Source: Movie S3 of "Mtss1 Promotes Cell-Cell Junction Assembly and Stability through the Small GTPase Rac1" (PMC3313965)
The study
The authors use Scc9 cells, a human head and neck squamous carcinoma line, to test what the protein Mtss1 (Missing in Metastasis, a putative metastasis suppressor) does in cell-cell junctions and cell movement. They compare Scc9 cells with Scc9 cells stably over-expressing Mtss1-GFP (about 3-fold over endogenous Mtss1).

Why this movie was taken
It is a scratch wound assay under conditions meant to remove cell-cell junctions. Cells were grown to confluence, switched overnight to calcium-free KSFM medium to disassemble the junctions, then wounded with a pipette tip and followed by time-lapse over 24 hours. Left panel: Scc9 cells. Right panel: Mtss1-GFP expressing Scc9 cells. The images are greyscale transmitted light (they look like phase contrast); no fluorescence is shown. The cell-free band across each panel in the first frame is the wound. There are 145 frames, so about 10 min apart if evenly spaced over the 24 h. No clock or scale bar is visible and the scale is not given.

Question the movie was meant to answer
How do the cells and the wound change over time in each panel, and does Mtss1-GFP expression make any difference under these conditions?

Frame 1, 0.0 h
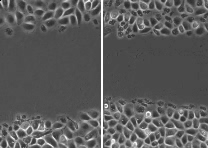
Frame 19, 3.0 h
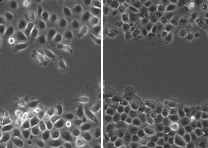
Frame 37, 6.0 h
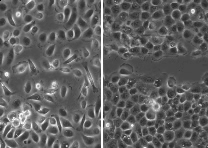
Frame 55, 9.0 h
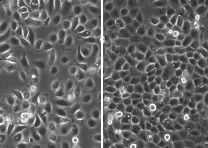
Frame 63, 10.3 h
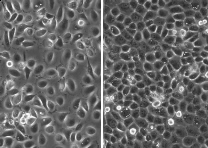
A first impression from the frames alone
Mtss1-GFP leaders make smooth, fan-shaped lamellae where Scc9 leaders are ragged or spindle-shaped. Seen: from about 2 h marginal Mtss1-GFP cells spread broad, rounded lamellae. At 5.3-6.2 h one leader carries a semicircular fan in front of a transverse cell body, rather like a keratocyte. Scc9 cells entering their wound over the same hours are mostly ragged, tapered or elongated. Established: Mtss1 has an I-BAR domain that binds curved membrane and a WH2 motif that binds actin. Inference: extra Mtss1 may change protrusion shape within each cell, by a route that does not need cadherins. That would mean calcium removal leaves part of the Mtss1 effect intact even though net closure is not blocked. The fans face open space, so crowding behind them explains their shape less easily, but leader cells in a dense sheet may still be shaped by their neighbours.

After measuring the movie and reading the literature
Smooth wound-edge fans, but cause not settled
In one calcium-free wound movie, at least five edge cells with extra Mtss1 made broad, fairly smooth fans while loose ordinary Scc9 cells were ragged, but the only detached Mtss1 cell made no fan, the two sheets differed in density, and ordinary Scc9 cells make smooth fans in another medium, so a direct effect of Mtss1 is not shown.

Untested first. The claim that Mtss1 itself shapes the protrusion needs isolated cells of both lines at matched density in calcium-free medium, a GFP-only line and actin staining. None exists in the files. The nearest test, Mtss1 cells that detach in the movie, has one case, and that cell has no fan.

What is seen: at least five Mtss1-GFP margin cells, three on the lower edge and two on the upper, spread rounded thin lamellae between frames 13 and 38. Leader A carries an arc about 15-18 pixels wide ahead of a transverse body. I saw no broad smooth fan among loose Scc9 cells, but at least three make broad fans with beaded rims, so the contrast is in smoothness more than width. These counts are unblinded, from one field per line. The numerical support is weak: margin tortuosity is 1.19-1.22 against 1.11-1.18, the flat share of the margin does not exceed the Scc9 upper edge until late, and my rim tracing failed on most Scc9 cells.

What is not shown is the cause. The one detached Mtss1 cell is a compact bright oval, like a free Scc9 cell. The Mtss1 sheet is denser, 9.4-11.5 against 6.6-8.3 bodies per 1000 covered pixels, and its wound is narrower. Under HGF, Scc9 cells also make broad smooth arcs, as do cells of the K4D line. These points favour sheet position, density and medium.

Several results go against that reading. The authors' staining shows no clear junctional E-cadherin in this medium in either line (Figure 2D), so cadherin-held cohesion is doubtful. Leader A stays fan-shaped when largely out of the margin. Free Scc9 cells under HGF have fans, so looseness alone does not abolish them. Isolated Mtss1 cells spread faster.

Rac1 evidence is mixed. Rac1-GTP is raised in confluent Mtss1 cells and remains high after EGTA, but the probe reads nearly the same at the free cell edge of both lines without calcium (Figure 4A, B, D). Fibroblasts lacking the protein have smoother edges, the opposite sign.

I put sheet position, density and medium at about 0.5, a cell-intrinsic Mtss1 effect at 0.25, contact-primed Rac1 at 0.15, and clone or optics at 0.1. The paper uses this movie only for closure rate and does not describe edge shape. What is left as new is one unmatched morphological difference.

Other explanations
1) Cell-intrinsic, cadherin-independent Mtss1 effect, about 0.25. For: no clear junctional E-cadherin in either line in this medium (Fig 2D); isolated Mtss1 cells spread faster (Fig S2B, about 71% against 32% at 2 h, p=0.02); ectopic MTSS1 is reviewed as giving lamellipodia in some cell types. Against: 0 of 1 detached cell has a fan; Rac1 probe lifetime at the free cell edge without calcium is nearly equal, about 1.81 against 1.84 ns, n=53 and 51, not marked significant (Fig 4D); Scc9 and low-expressing K4D cells make fans; MIM-null fibroblasts have smoother edges.
2) Contact- or confluence-primed Rac1, about 0.15. For: Rac1-GTP is up in confluent, not subconfluent, Mtss1 cells (Fig 4A) and about 2.9 against 1.0 at time 0 after EGTA (Fig 4B, one experiment representative of 2). Against: Fig 4D, as above. Not imaged in the wound.
3) Difference between stable clones, debris or optics, about 0.1. One Mtss1 line, no GFP-only line; Scc9 margin has debris.
Splicing or compression is unlikely: the fan moves coherently over more than 10 frames.

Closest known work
PMC3313965 (source, opened) is the nearest: same lines, faster isolated-cell spreading, confluence-dependent Rac1. Left as new: only an unmatched, one-field difference in margin lamella smoothness in calcium-free medium.
PMC11615175 (review, passages opened): ectopic MTSS1 gives lamellipodia or junctional F-actin depending on cell type; not Scc9 wounds.
PMC10173786 (passages opened): MTSS1 with WAVE-2 and Arp2/3 in junctional lamellipodia-like protrusions of MDCK cells; not a wound edge.
PMC3111439 (passages opened): MIM-null fibroblasts have smooth, cortactin-rich edges; opposite sign, loss of function.
PMC3131255 (passages opened): MTSS1 overexpression slows wound closure and raises adhesion in oesophageal squamous cancer cells; no edge shape in passages read.

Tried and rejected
My own first reading, that retained junctional cohesion explains the fans, is narrowed: Fig 2D speaks against cadherin-based cohesion. Whole-margin tortuosity: small difference, affected by halo and loose cells. Radial rim tracing: failed on most Scc9 rims. Absolute-threshold body counts: biased by contrast, replaced by contrast-normalised counts. First island detection missed the detached Mtss1 cell; lighter closing recovered it. Searches gave no direct match.

